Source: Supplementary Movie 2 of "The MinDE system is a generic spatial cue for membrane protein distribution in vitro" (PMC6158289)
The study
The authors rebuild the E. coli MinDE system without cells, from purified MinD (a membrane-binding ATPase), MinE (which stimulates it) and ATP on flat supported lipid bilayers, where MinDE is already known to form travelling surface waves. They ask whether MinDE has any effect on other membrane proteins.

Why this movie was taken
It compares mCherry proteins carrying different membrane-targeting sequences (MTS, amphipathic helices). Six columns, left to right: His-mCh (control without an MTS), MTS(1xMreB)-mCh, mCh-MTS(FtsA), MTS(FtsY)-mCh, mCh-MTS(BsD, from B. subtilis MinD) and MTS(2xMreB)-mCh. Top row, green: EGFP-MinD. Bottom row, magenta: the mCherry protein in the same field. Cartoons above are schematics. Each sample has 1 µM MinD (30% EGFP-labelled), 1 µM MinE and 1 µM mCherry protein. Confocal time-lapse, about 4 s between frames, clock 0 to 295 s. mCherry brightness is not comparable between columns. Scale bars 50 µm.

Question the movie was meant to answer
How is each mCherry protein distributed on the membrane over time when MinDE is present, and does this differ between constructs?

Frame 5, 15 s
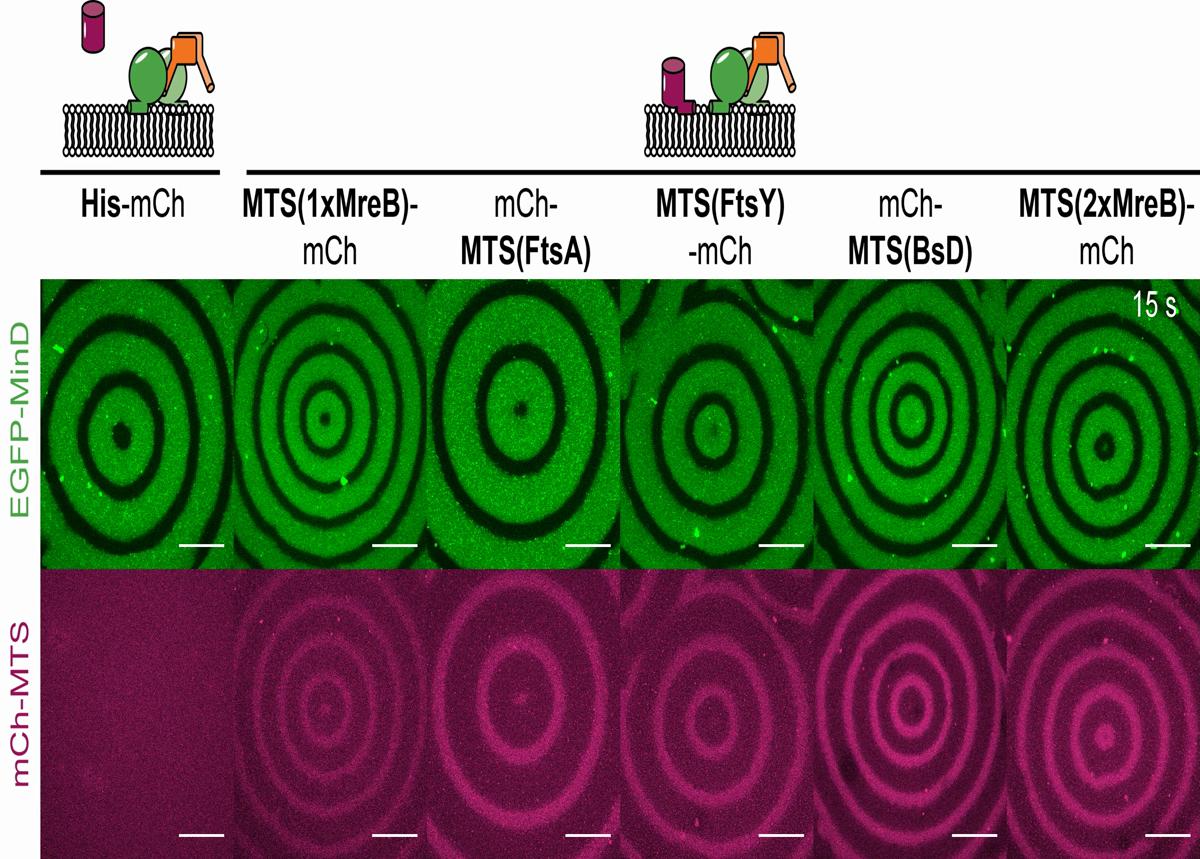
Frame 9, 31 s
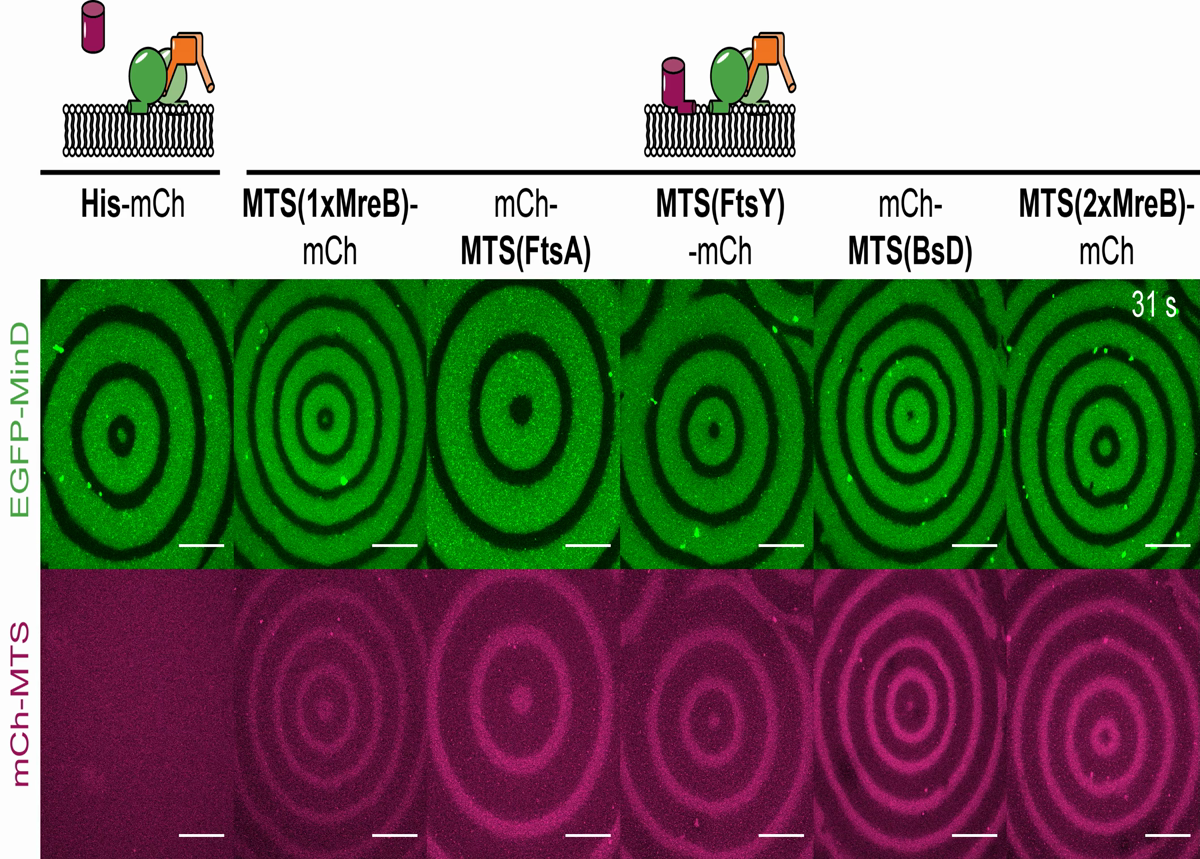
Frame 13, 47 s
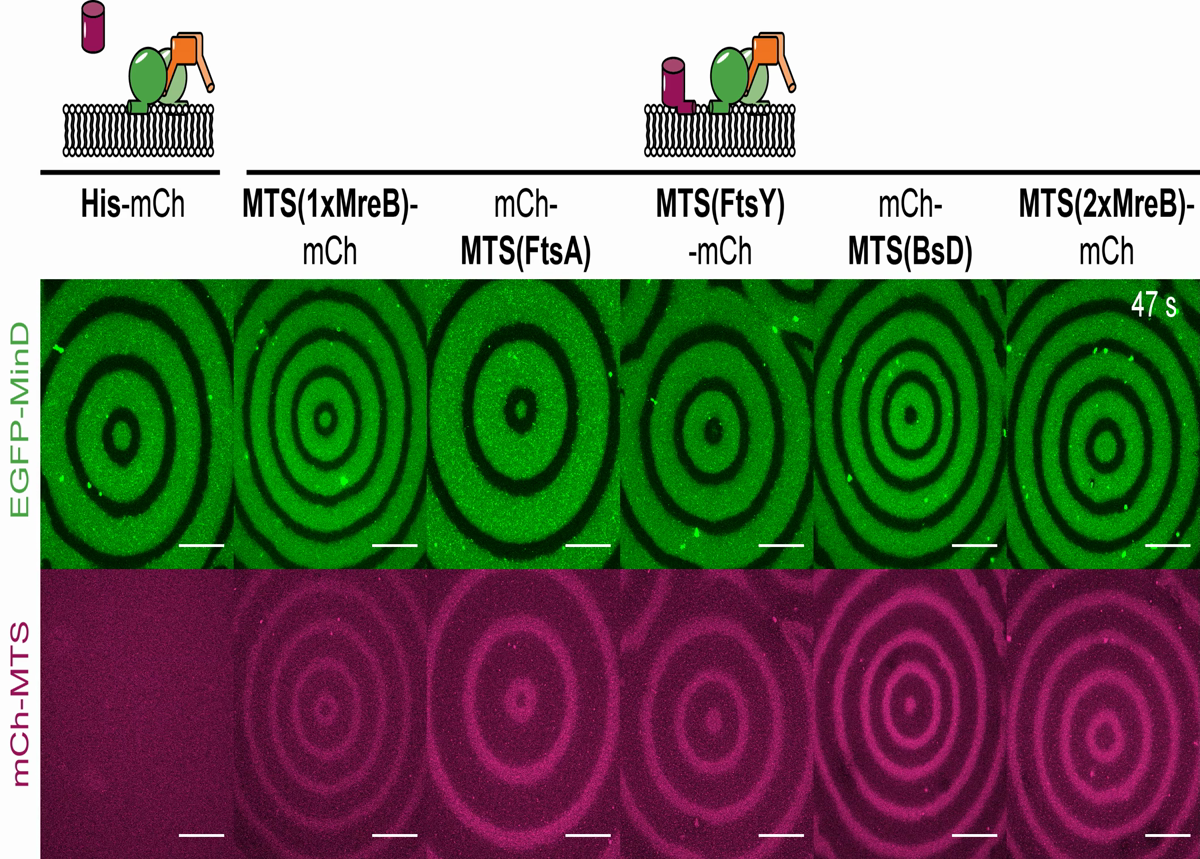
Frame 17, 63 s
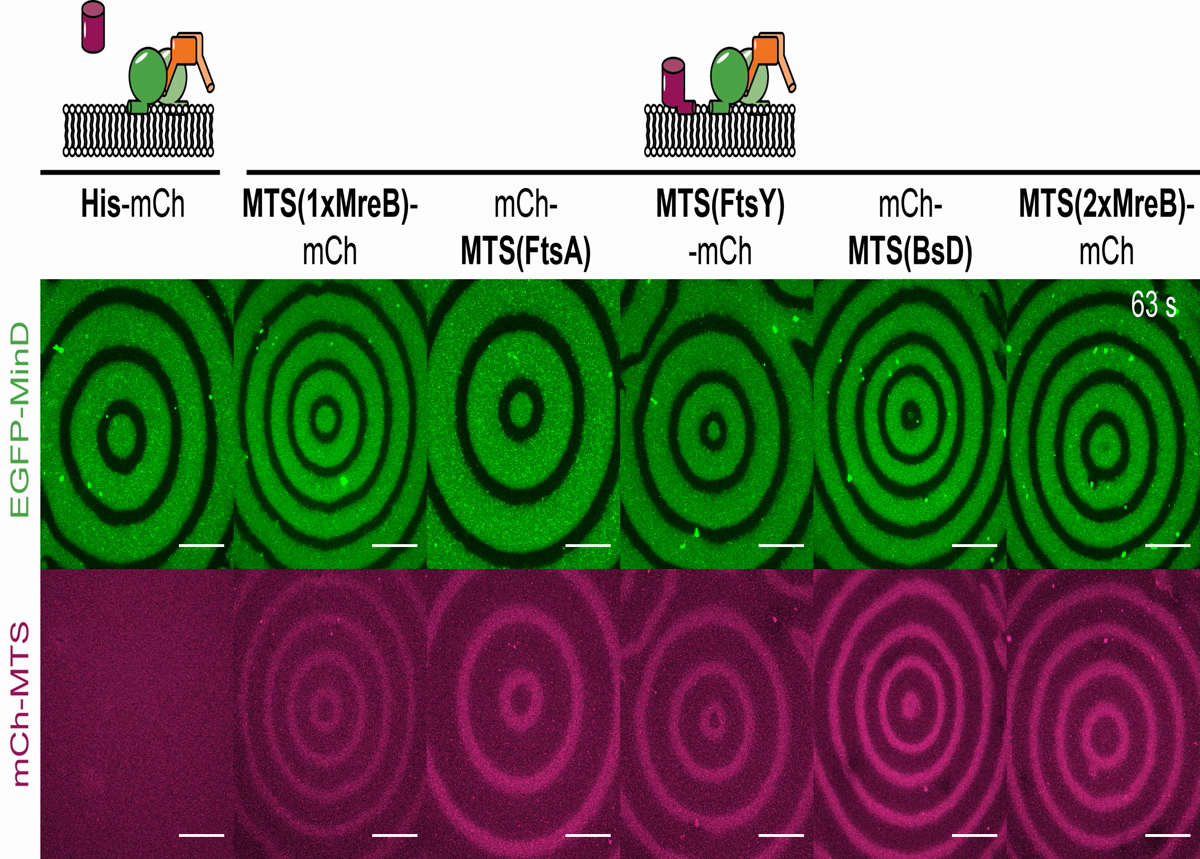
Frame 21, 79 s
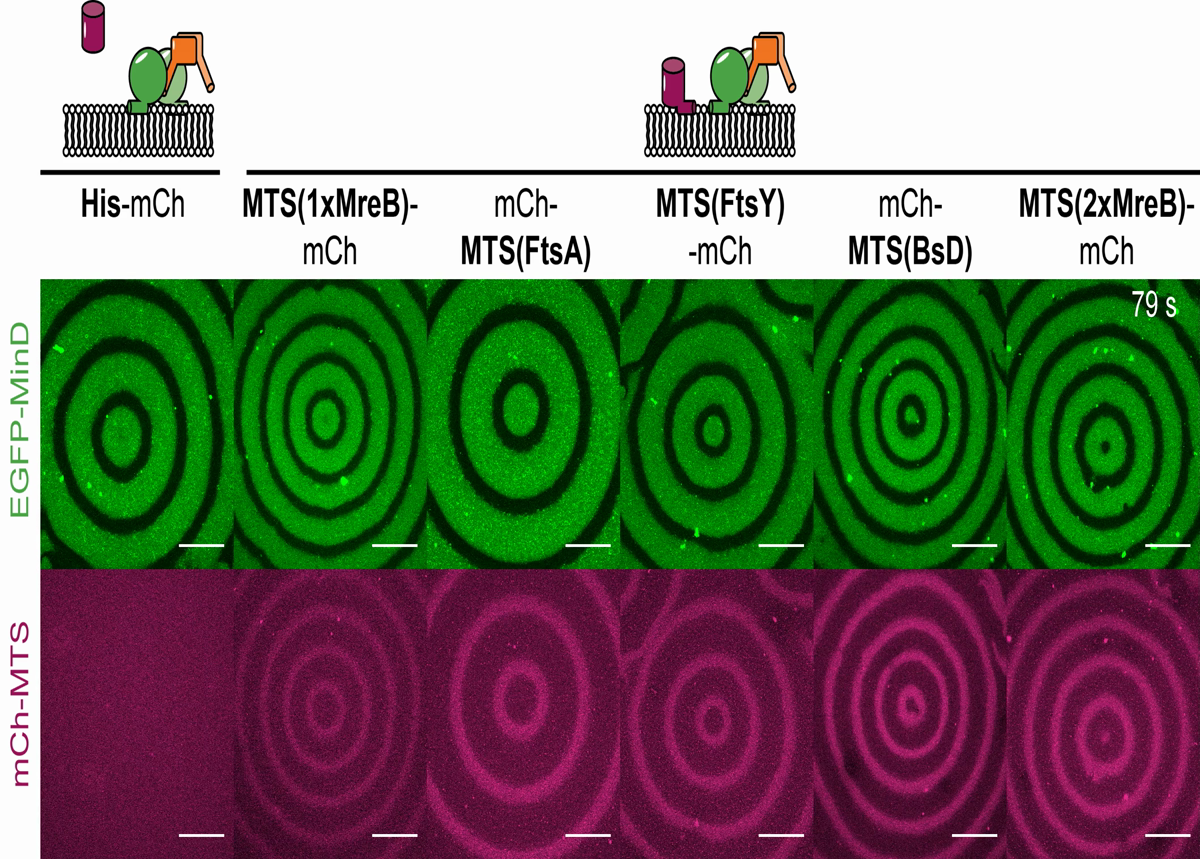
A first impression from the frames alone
Vacated membrane refills with helix protein across a MinD-rich band, far from any mCherry ring. The frames show isolated mCherry spots in new gaps, separated from the nearest ring by MinD-rich membrane. In FtsA the spot at 127 s is about 30 µm from its ring. Established knowledge: lipid diffusion of a few µm² per second on supported bilayers is too slow to cross that distance in about 15 s. Inference: the spot fills from solution or from residual protein still bound beneath dense MinD. Local exchange thus contributes to the pattern, although this does not show how protein is lost when MinD returns.

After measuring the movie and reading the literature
New MinD gaps probably refill from solution
When a hole opens in the MinD coat, helix-tagged mCherry brightens inside it within seconds, and for three of the five helix proteins the surrounding membrane shows no extra loss to pay for this, which points to protein arriving from the liquid above; for the other two the result was mixed, and no bleaching or wash-out test was made.

First the limits. The tests that would settle the source, bleaching the bound protein or washing out the soluble protein, were not made, and each construct is one field. One of my own tests also came out mixed for two of five constructs.

In a MinDE target pattern MinD periodically leaves the membrane at the centre. The first reader saw helix-tagged mCherry appear there as a spot far from any mCherry ring. That is correct: it happens in 16 of 16 openings across five helix proteins, and the non-binding control shows no pattern. In FtsA the nearest ring edge is 31-37 um away across MinD-rich membrane. The spot lags MinD loss by 4-8 s in four constructs (2-14 s in the noisy 1xMreB), against 3-6 s where rings pass at 40 um.

The reader left two sources open: solution, or residual protein under MinD. Unless it changes brightness, residual protein is already in the starting signal, so it must be gathered from around the gap and leave a deficit. In FtsA the total within 24 um rises in 3 of 3 openings with no compensating loss. In short-wavelength constructs the previous ring is still leaving, and raw totals outside the gap are strongly negative. I therefore compared each surround with a travelling wave at the same age. FtsA, 2xMreB and FtsY show no extra loss in 7 of 7 testable openings. BsD shows extra loss in 2 of 3 (one of them 69% of the gain), and 1xMreB in 2 of 3 (one exceeding its small gain). Lateral gathering is thus unlikely to dominate in three constructs and is less well excluded in two.

The streptavidin movie shows that the test can fail. This lipid-anchored protein brightens in new gaps too, and the surround darkens in 5 of 5 distinct gaps. Loss is about equal to or above the gain in 3 of 5, and 17-26% of it at first measurement in the other two. Brightening of a gap alone therefore does not prove exchange with solution; the missing surround loss is what argues for it. The two movies differ in wave geometry.

Inference: net binding from solution dominates, most securely for FtsA, 2xMreB and FtsY. How protein leaves when MinD returns is not addressed.

The source paper reaches this conclusion already: it infers local attachment and/or detachment of mCh-MTS from the absence of large-scale gradients, and draws it in Fig. 7b; the reviewer reply speaks of attachment from solution. Fig. 2b shows the spots, and Supplementary Fig. 2a shows the waves without labelled MinDE. Only the gap budget is extra.

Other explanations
(1) Flow from the distant ring: about 1-2%. It would have to cross 31-37 um of MinD-rich membrane in FtsA with no travelling signal.

(2) Gathering of residual protein from the adjacent MinD band, as streptavidin does: dominant about 8% for FtsA, 2xMreB, FtsY (no extra loss in 7 of 7), about 20% for BsD and 1xMreB (extra loss in 4 of 6). A minor share is not excluded in any construct.

(3) Residual protein in place becoming brighter: about 5%. Waves of 2xMreB persist with unlabelled MinDE (Supplementary Fig. 2a), which excludes an EGFP effect there; other brightness changes are untested. Without a brightness change, protein already in place is in the baseline and cannot give a net gain.

(4) Bleed-through, focus or display artefact: under 1%. His-mCh is flat and the sign is opposite to bleed-through.

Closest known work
PMC6158289 (source, opened): same conclusion, local attachment/detachment for mCh-MTS against lateral transport for streptavidin, argued from absence of large-scale gradients. Left as new: only the gain-loss budget at newly opened gaps, clean in three of five constructs.

PMC9262947 (opened, passages read): MinDE waves without MinC pattern FtsA and FtsA-anchored FtsZ in antiphase. Same exclusion effect, different cargo; the passages read do not test the source of refilling protein.

Not opened: PMC8155659, PMC5473585 (search hits only, MinD and MinE membrane affinity); Shih 2019 (known from a reference list in a check, not found).

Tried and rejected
Automatic band-minimum budget for 2xMreB and FtsY locked onto the wrong ring. Radial measurement of Movie 14 failed because the MinD and mCherry centres disagreed. Uncorrected totals beyond 5 um in short-wavelength constructs are contaminated by the departing ring and were replaced by the travelling-wave comparison. Streptavidin values after gaps merged (frames 43 and 83; loss 59-71% of gain) are not counted. My earlier wording that streptavidin gain and loss balance overall was too strong, since one large opening supplied about half the summed gain. Eight literature searches gave no direct test of this point.

